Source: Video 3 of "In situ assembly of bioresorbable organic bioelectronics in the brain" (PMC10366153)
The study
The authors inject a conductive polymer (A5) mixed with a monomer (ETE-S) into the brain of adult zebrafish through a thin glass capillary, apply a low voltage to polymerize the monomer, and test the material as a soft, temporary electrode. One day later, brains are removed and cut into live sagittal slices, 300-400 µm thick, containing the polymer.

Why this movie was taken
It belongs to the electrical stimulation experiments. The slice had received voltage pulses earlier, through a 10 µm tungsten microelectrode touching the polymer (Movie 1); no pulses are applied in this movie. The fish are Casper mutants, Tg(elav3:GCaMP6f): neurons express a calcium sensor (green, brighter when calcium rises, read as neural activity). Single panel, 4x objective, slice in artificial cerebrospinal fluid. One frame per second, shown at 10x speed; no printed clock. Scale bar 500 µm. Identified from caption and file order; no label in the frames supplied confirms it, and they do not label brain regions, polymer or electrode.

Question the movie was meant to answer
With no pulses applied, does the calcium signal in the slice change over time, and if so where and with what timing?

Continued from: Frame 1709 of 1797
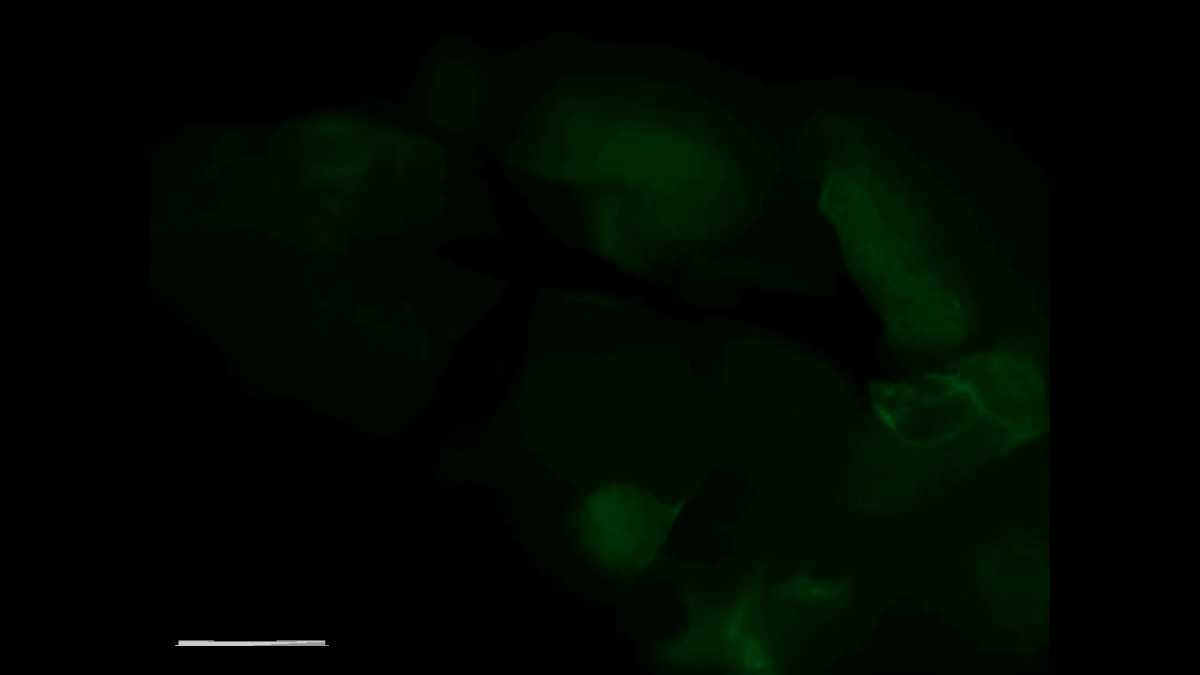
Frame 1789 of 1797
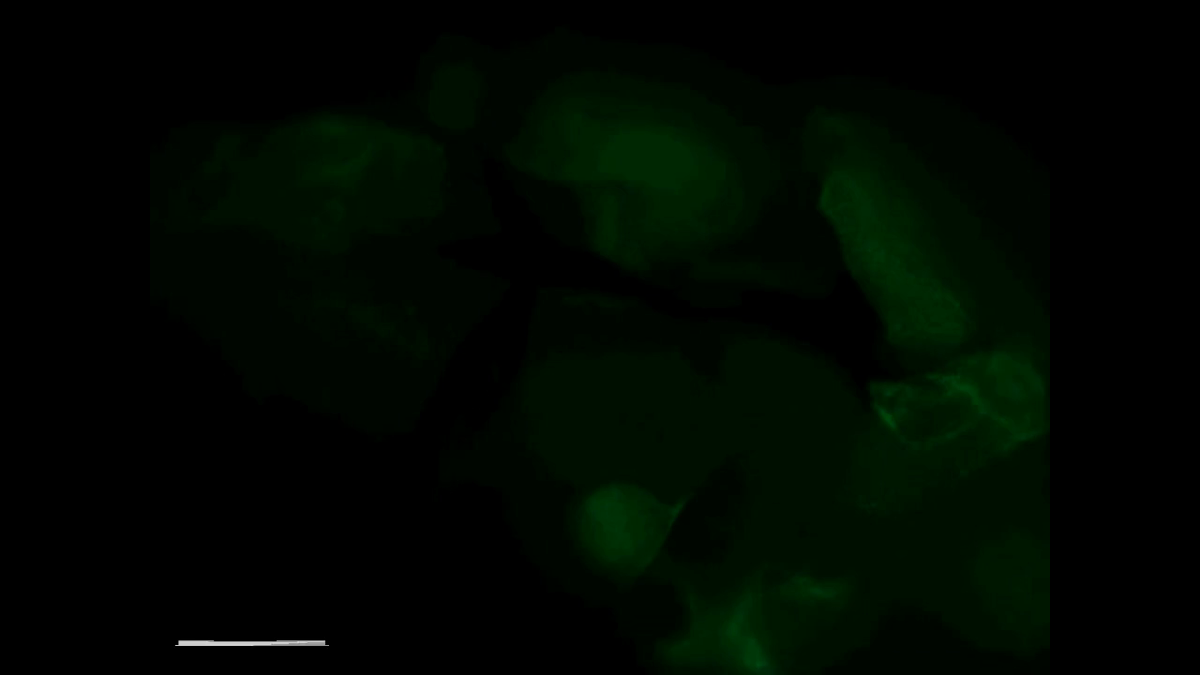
The slice ends the recording without a new burst. Neurons of the presumed cerebellum hold a moderate signal with only faint flicker at the tectal end, no exchange between the ends and no outer-strip rise. The hindbrain mass gains a few percent on its far side, perhaps the start of another slow climb, but too little to call. The early cerebellar rhythm has not slowed; it quickened as it shrank and then broke up, and the large event left even less. Lasting synaptic depression, desynchronization or falling energy supply in a thick slice could each contribute.

Over the whole movie, then, calcium does change without pulses, but regionally: cycling cerebellar bursts, one large cerebellar event that spread inward, three long hindbrain events and one early tectal event. The same slice was quiet for about two minutes before its first pulse and made only one small cerebellar flash between pulses, so the activity appeared after stimulation. That order fits an after-effect but does not prove one, since time in the chamber, slicing injury and the implant were not controlled separately.

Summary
Neurons in this live slice carry GCaMP6f, so a brighter patch reports raised calcium, probably from sustained firing in a local population. Three file frames are taken as about one second, so the movie spans about ten minutes. In the presumed cerebellum, the tectal end burst near frames 31, 94, 148 and 202, every 18 to 21 seconds, while the hindbrain end burst every 26 to 30 seconds. Both rhythms quickened, to about 10 and 20 seconds, as their swings shrank, and few clear bursts remained after frame 690. The presumed tectum had one event, from about frame 75 to 190, spreading toward the cerebellum, the forebrain side and then deeper. Tissue behind the hindbrain strands had three long events (about frames 100 to 430, 560 to 865 and 1295 to 1560). A large cerebellar event began at the outer surface near frame 1204, reached the inner band by about 1228 and faded over some 50 seconds; flicker at the tectal end then stayed about half as large or less. The ventral group showed no event. Recurrent excitation, with synaptic depression or potassium currents ending each burst, probably sustains the smaller events.

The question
Yes: calcium changes over time with no pulses applied, and it does so regionally. The movie answers where and when in frames; conversion to seconds is inferred from playback speed. Frames 41, 77 and 101 show the two cerebellar ends bursting on separate schedules, 121 the tectal event, 1209 to 1241 the large cerebellar event, and 1365 to 1485 the third hindbrain event. Region names are inferred. In the earlier movie of the same slice, cerebellum and tectum were steady for about two minutes before the first pulse, and the pulses then drove cerebellum, tectum and briefly the hindbrain tissue. The activity therefore appeared after stimulation in regions that had responded to it. Time in the chamber, slicing and the implant remain alternatives; unstimulated slices with and without implant are needed.

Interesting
First, the cerebellar bursts were not simply random at the start. Two neighbouring groups kept different periods, and both quickened while shrinking. The timing is secure; the cause is a guess. Shallower bursts may need less recovery, or cells may lose step. Cellular imaging would tell falling synchrony from falling firing.

Second, the large cerebellar event moved inward at about 50 µm per second, roughly 3 mm per minute, and left reduced flicker. Both fit spreading depolarization, reported at 1.7 to 9.2 mm per minute (PMC9410770) and inducible in an isolated zebrafish brain (PMC12540463). The order is secure, the mechanism and layer identity are not. DC-potential and potassium recording would test it. The tectal event, at about 2 mm per minute, deserves the same test.

Third, the hindbrain tissue repeated a fixed route: in its first and third events the far side peaked first and the part meeting the strands 15 to 27 seconds later, about 180 µm away; the second stayed on the far side. I am fairly sure of the order and unsure of the cells. Cutting between hindbrain and cerebellum would test whether it runs alone.

